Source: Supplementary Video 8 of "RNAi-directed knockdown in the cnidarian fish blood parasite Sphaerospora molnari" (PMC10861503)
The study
The authors isolate blood stages of the myxozoan S. molnari from infected common carp, keep them in short-term culture at 26 °C, and soak them in double-stranded RNA to knock down either of two unusual actin genes, ACT1 and ACT2. These stages have a cell-in-cell structure (a primary cell containing secondary cells). Earlier work described membrane folds on the primary cell surface and a non-directional rotation of the cell about its own axis.

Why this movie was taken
It is one of a set of live recordings comparing knockdown cells with untreated cells and cells given non-target GFP dsRNA, at 24 h and 48 h. This one shows cells after 48 h with ACT2 dsRNA. Single panel, transmitted light, inverted microscope, 40× objective, 96-well plate; no fluorescent marker, so grey levels report no protein. The methods give 29.97 frames per second for 60 s, but many frames in the file are repeats and no clock is printed, so real timing is uncertain. Scale bar 5 µm. The VEED.IO mark is from editing software.

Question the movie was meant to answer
What do the shape, surface and movement of the parasite cells look like 48 h after ACT2 dsRNA treatment?

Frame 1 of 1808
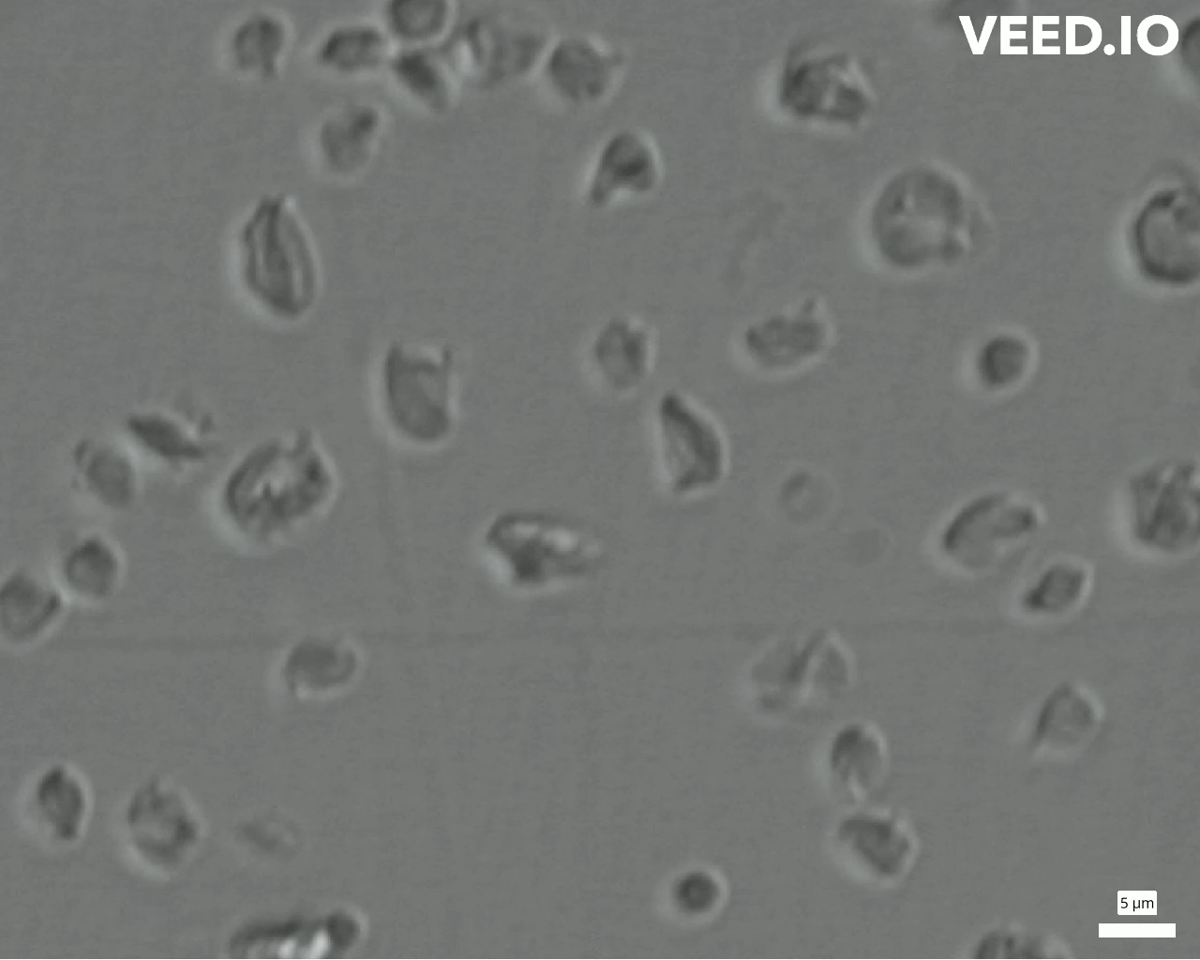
These are blood stages of the myxozoan *Sphaerospora molnari*, a microscopic cnidarian parasite in which a primary cell encloses secondary cells. Earlier work described folds on the primary cell's membrane and a non-directional rotation of the cell about its own axis. Actin filaments beneath the membrane probably raise and move these folds, as they do in protrusions of other motile cells. The experiment asks what remains of shape, surface and movement after 48 h with double-stranded RNA against ACT2, one of the parasite's two unusual actins. RNAi should destroy the transcript, but existing ACT2 protein may persist and ACT1 may compensate.

At this moment the population is mixed, and many cells still hold asymmetric shapes. One elongated cell carries lengthwise ridges, a cup-shaped neighbour bears two projections at one end, and others taper or have ragged margins, so surface structure has not been lost across the culture. A few small cells are smooth and round, which could mean lost folds, a different stage, released secondary cells or host cells. The faint outlines may be dying cells or cells out of focus. Internal boundaries are too unclear to identify secondary cells confidently. A single frame cannot show whether these projections are moving or fixed, and without the controls none of these shapes can be attributed to ACT2 loss.

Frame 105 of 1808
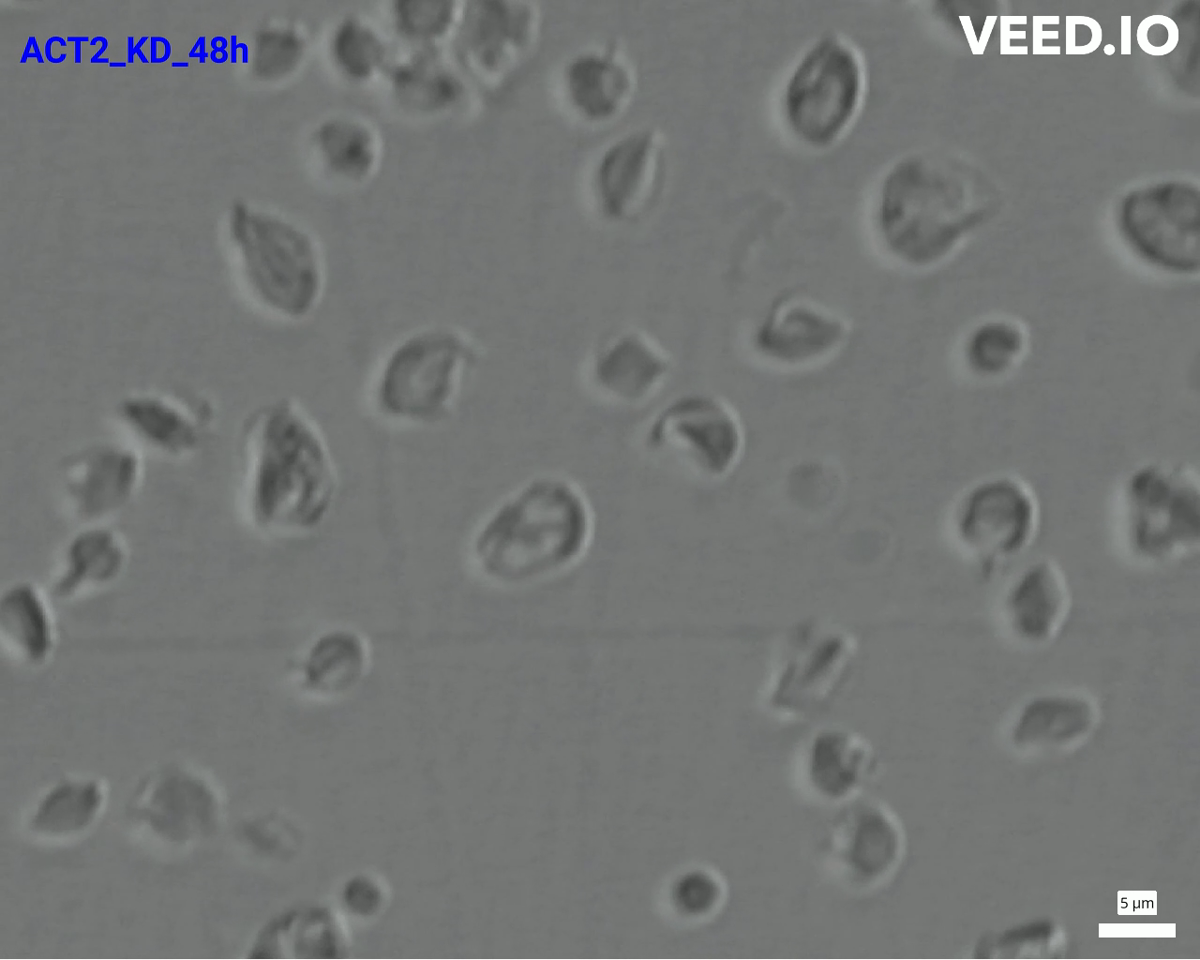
Most of the parasites are actively moving, so 48 h of ACT2 dsRNA has not stopped surface motility in this field. They turn and reshape almost on the spot: the cup-shaped cell's two projections give way to a ragged edge, then to a single hooked one, while the ridged cell narrows and then broadens to a teardrop with a tapered tip. The large central cell passes from irregular to elongated to broadly oval. Projections are therefore transient, not fixed, which the first frame could not show.

Neighbours change in different ways with no shared displacement, arguing against drift or bulk flow as the cause. One small round cell, about 3 µm across, and the faint outlines do not move at all; a free body that small should jitter visibly, so they are probably stuck to the plate and show only that the field is steady. Motion without net travel fits the known non-directional rotation, but turning an asymmetric cell also alters its outline, so rotation and true deformation are only partly separable here. Probably, actin filaments keep assembling and disassembling beneath the folds, supplied by ACT1, leftover ACT2 or both. Whether this activity is slower or coarser than normal needs the controls, and real speed is uncertain.

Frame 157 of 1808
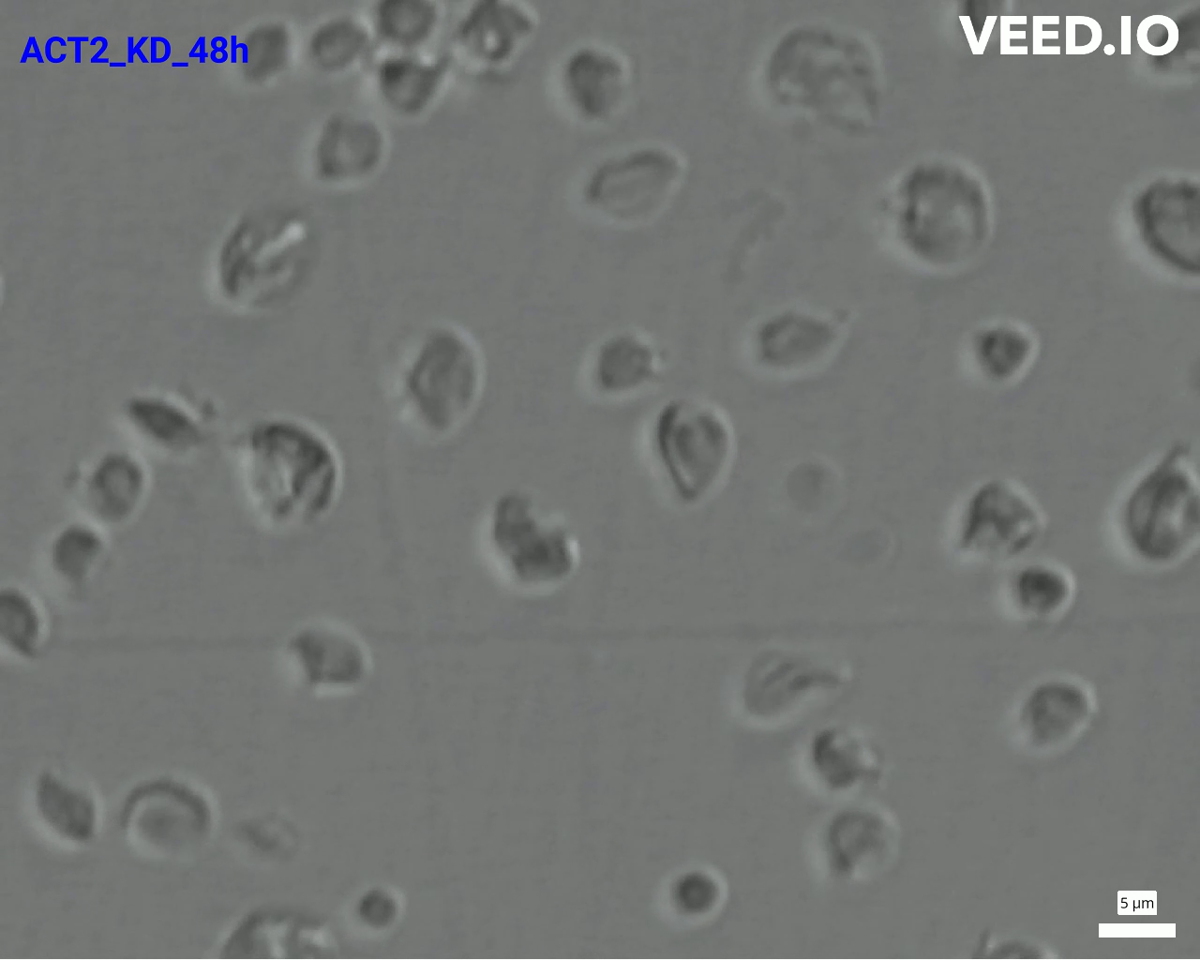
The parasites keep tumbling and refolding without travelling, and this stretch supports rotation out of the focal plane more strongly. The large central cell turns from an oval to a broad, pale face, then to a narrow, denser profile, and now shows a deep notch at one end. The cell near the upper edge does the reverse, going from compact and dense to broad and faint. Such alternation suits flattened or folded bodies seen face-on, then edge-on.

Turning alone probably does not explain everything. A smaller helmet-shaped cell beside the central one, not the cup-shaped cell followed earlier, closes its gap into a complete oval with an inner crescent, then a teardrop, and a spindle-shaped cell above it rounds up with an oblique fold across it before flattening out again. The cup-shaped cell itself becomes briefly star-shaped. Membrane folds therefore probably still sweep over the surface; in earlier live recordings such folds were what gave the impulse for rotation (PMC5159882). The notch is more likely a fold or concavity than division.

The smallest, smoothest round cell remains still, but another round cell becomes slightly angular, so roundness alone does not mark an inactive cell.

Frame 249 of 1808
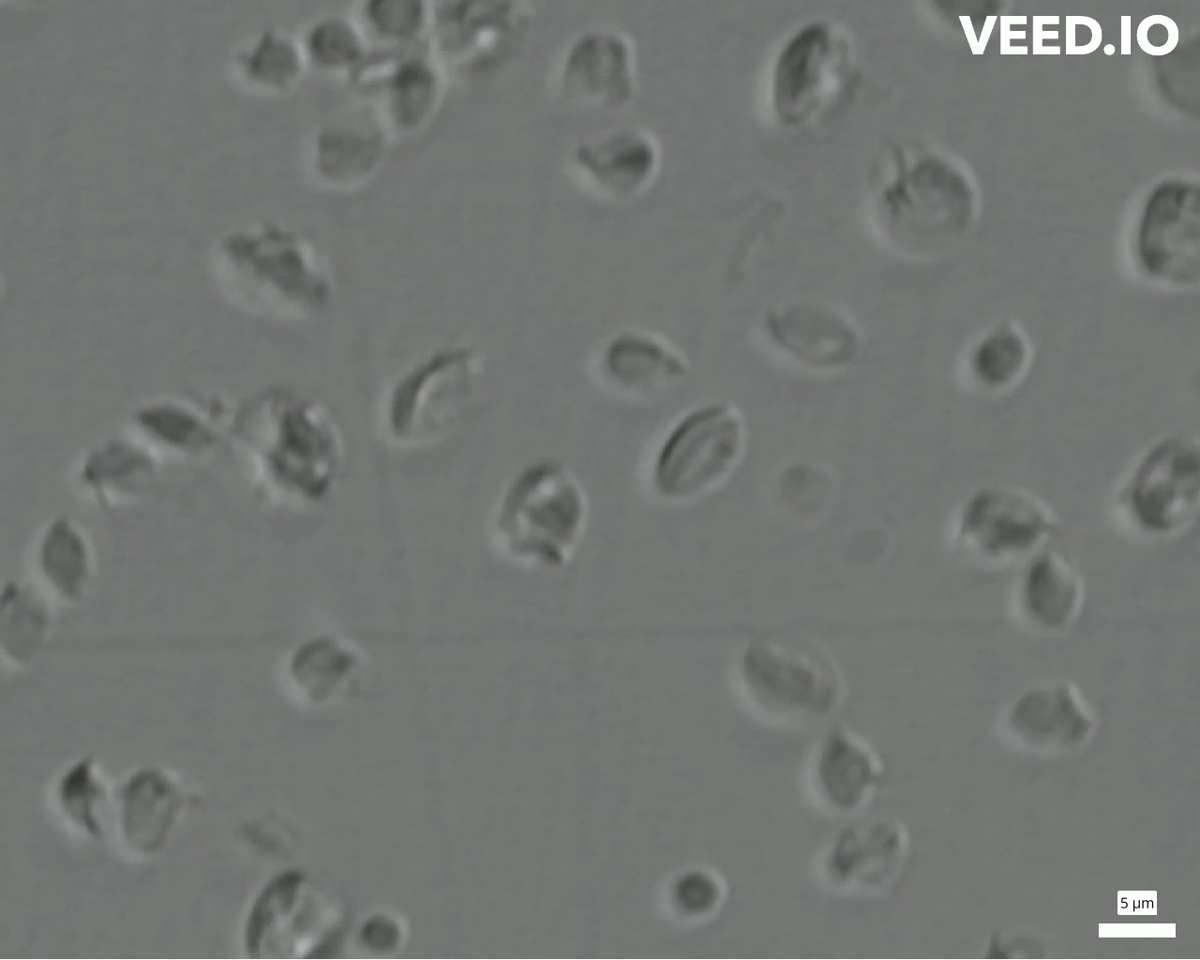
The parasites are still remodelling their surfaces, and the notched central cell now strengthens the case for folding over division. Its notch gives way to a thin spike at one end, then a fan of lengthwise ridges, a smooth oval, a curled cup, a spindle and finally a compact folded body, with no daughter cell separating. A rigid body turning over would hardly show both a smooth oval and a ridged fan, so membrane folds are probably rising and flattening as the cell rotates.

Pace differs between neighbours. The oval cell beside it holds its outline for most of this interval, then thins to a crescent with one dense margin, while the large folded cell to its left rearranges throughout. Because they share the same frames, uncertain timing cannot explain this contrast. Uneven ACT2 knockdown, developmental stage or cell health could. Fine projections also persist, with finger-like ones now at the edge of a large rounded cell, so this field still shows no general loss of protrusions. The smallest round cell remains inert.

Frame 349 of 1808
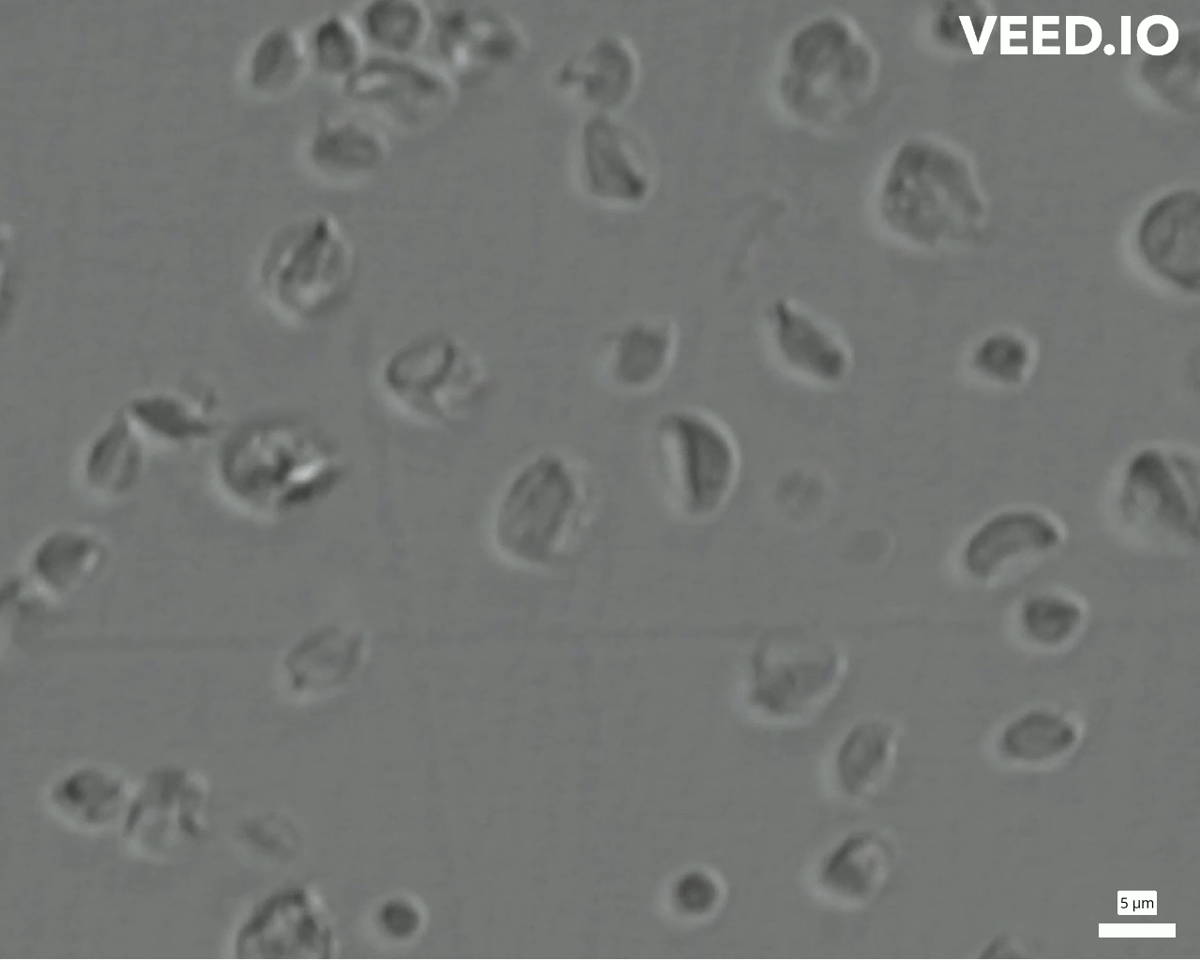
The parasites switch between quiet and active phases, which weakens my earlier suggestion that the slow oval cell differed in knockdown or health. That cell, a crescent at the start, reopens into a broad oval, then develops crossing inner ridges and a looped fold, so its pace now resembles its neighbours'. Roundness is also temporary: a pointed small cell at the right becomes round, notches, tapers and ends lens-shaped.

The ridged oval cell near the centre changes more progressively, narrowing to a bent spindle, then widening through a wedge into a half-moon with one straight, dense edge. A sheet-like fold turning through the focal plane would probably look like this, though bending of the whole cell could too. Meanwhile the central cell swings repeatedly between compact, smooth oval and spiky forms.

The large rounded cell loses its fingers and becomes angular, so these projections were transient or turned out of view. Some actin-based surface remodelling probably persists; the smooth, inert round cell shows no shape change.

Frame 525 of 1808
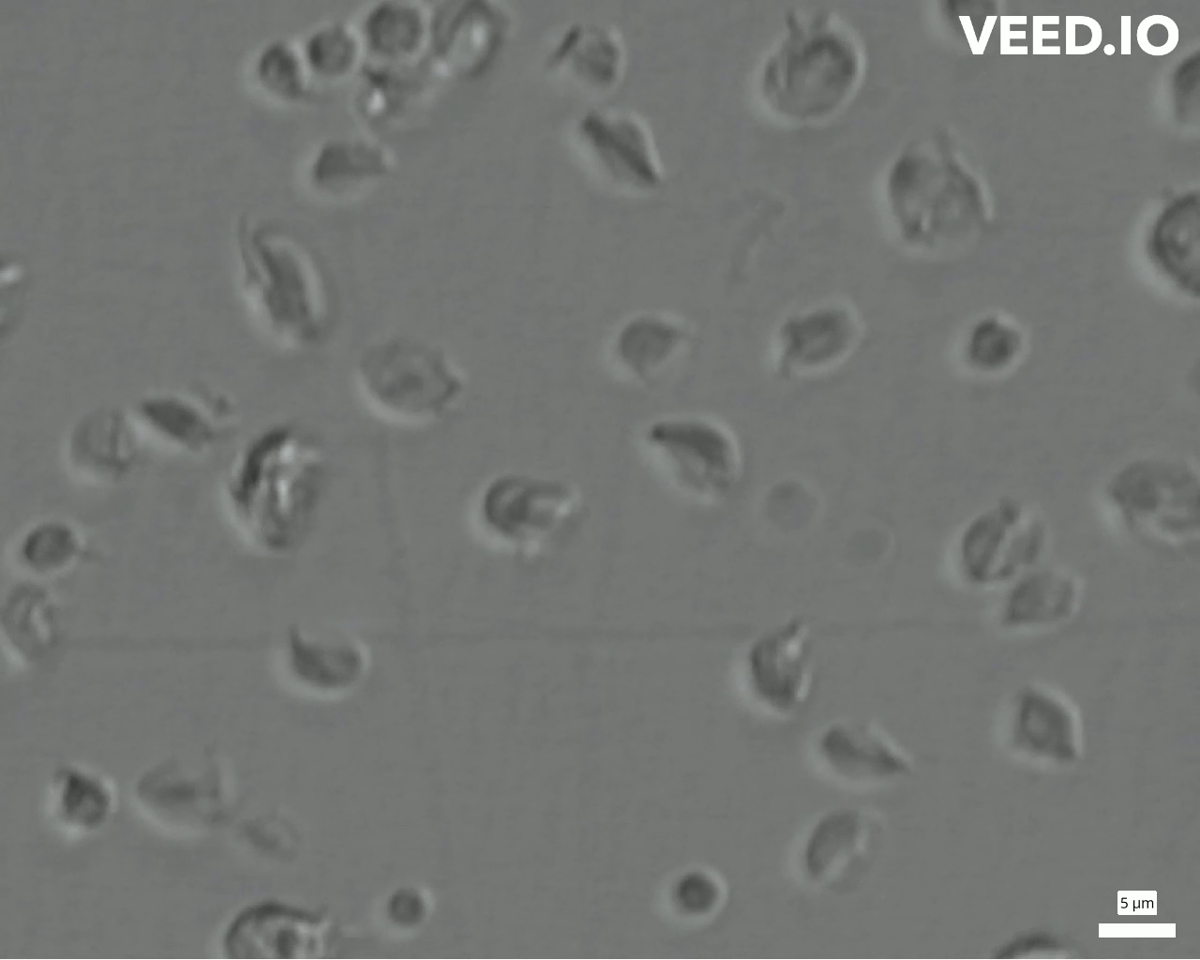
The parasites keep remodelling, and on one cell the projections are concentrated on one side. In the oval cell that earlier seemed slow, the end facing the centre of the field and the adjoining upper margin repeatedly change from a lacy fringe to spikes to a short toothed tip, while the opposite side stays mostly smooth and rounded. Because the fringe changes form while staying on that half of the cell, rotation alone explains it poorly; this is so far the best evidence for true surface deformation. Actin turnover may be stronger there for the moment, but nothing here labels actin, and earlier work saw folds form on several sides at once and actin bundles along the primary cell's edge generally (PMC5159882), so a permanently active region is unlikely.

The central cell also turns or folds, passing from spindle to compact ball before a frayed edge reappears. The large angular cell shows fingers again, so their earlier disappearance was not a lasting loss. Some small cells are rounded yet bear a point or thin thread, whereas the smoothest round cell remains inert. Protrusive activity therefore persists after ACT2 dsRNA, but whether its one-sidedness is normal needs the controls.

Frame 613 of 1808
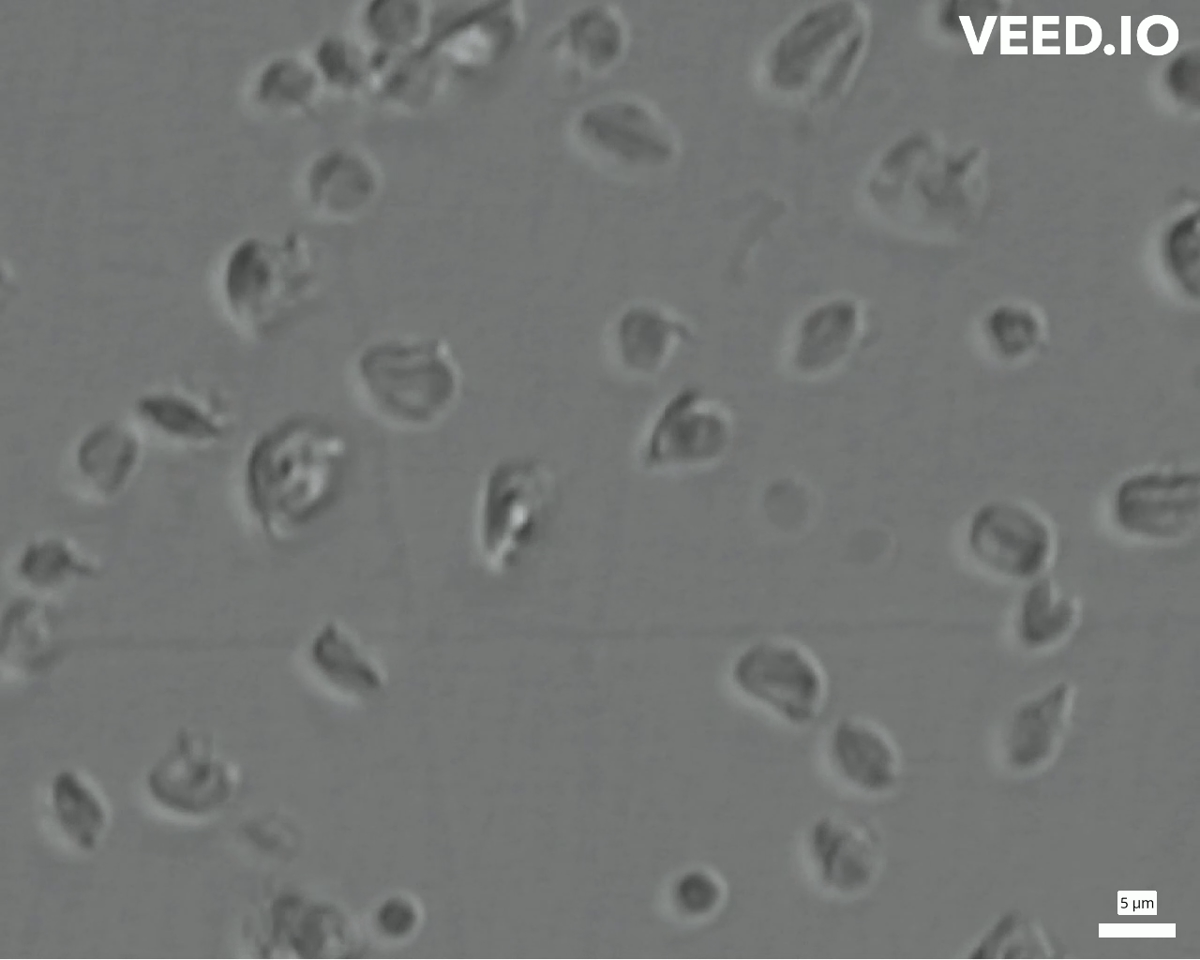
The parasites keep turning and remodelling together, and the once-slow oval cell now shows both. Its projecting side moves from facing the centre of the field to the cell's upper margin. There it draws into a peak, then one slender projection above a compact body, and finally a short rim on a cup. One-sided protrusion still fits, but the active side probably turns with the cell, so rotation now adds to the changing fringe. The change from fringe to single projection could still involve folds merging or retracting.

The central cell's ragged margin also reappears on different sides, consistent with irregular rotation. The half-moon cell opens into a smooth ellipse with a lengthwise ridge, briefly holds it, then folds into a hooded form. The large angular cell at the upper right breaks into several blunt lobes and stays lobed. Surface activity therefore shows no progressive loss here. The smoothest round cell stays inert.

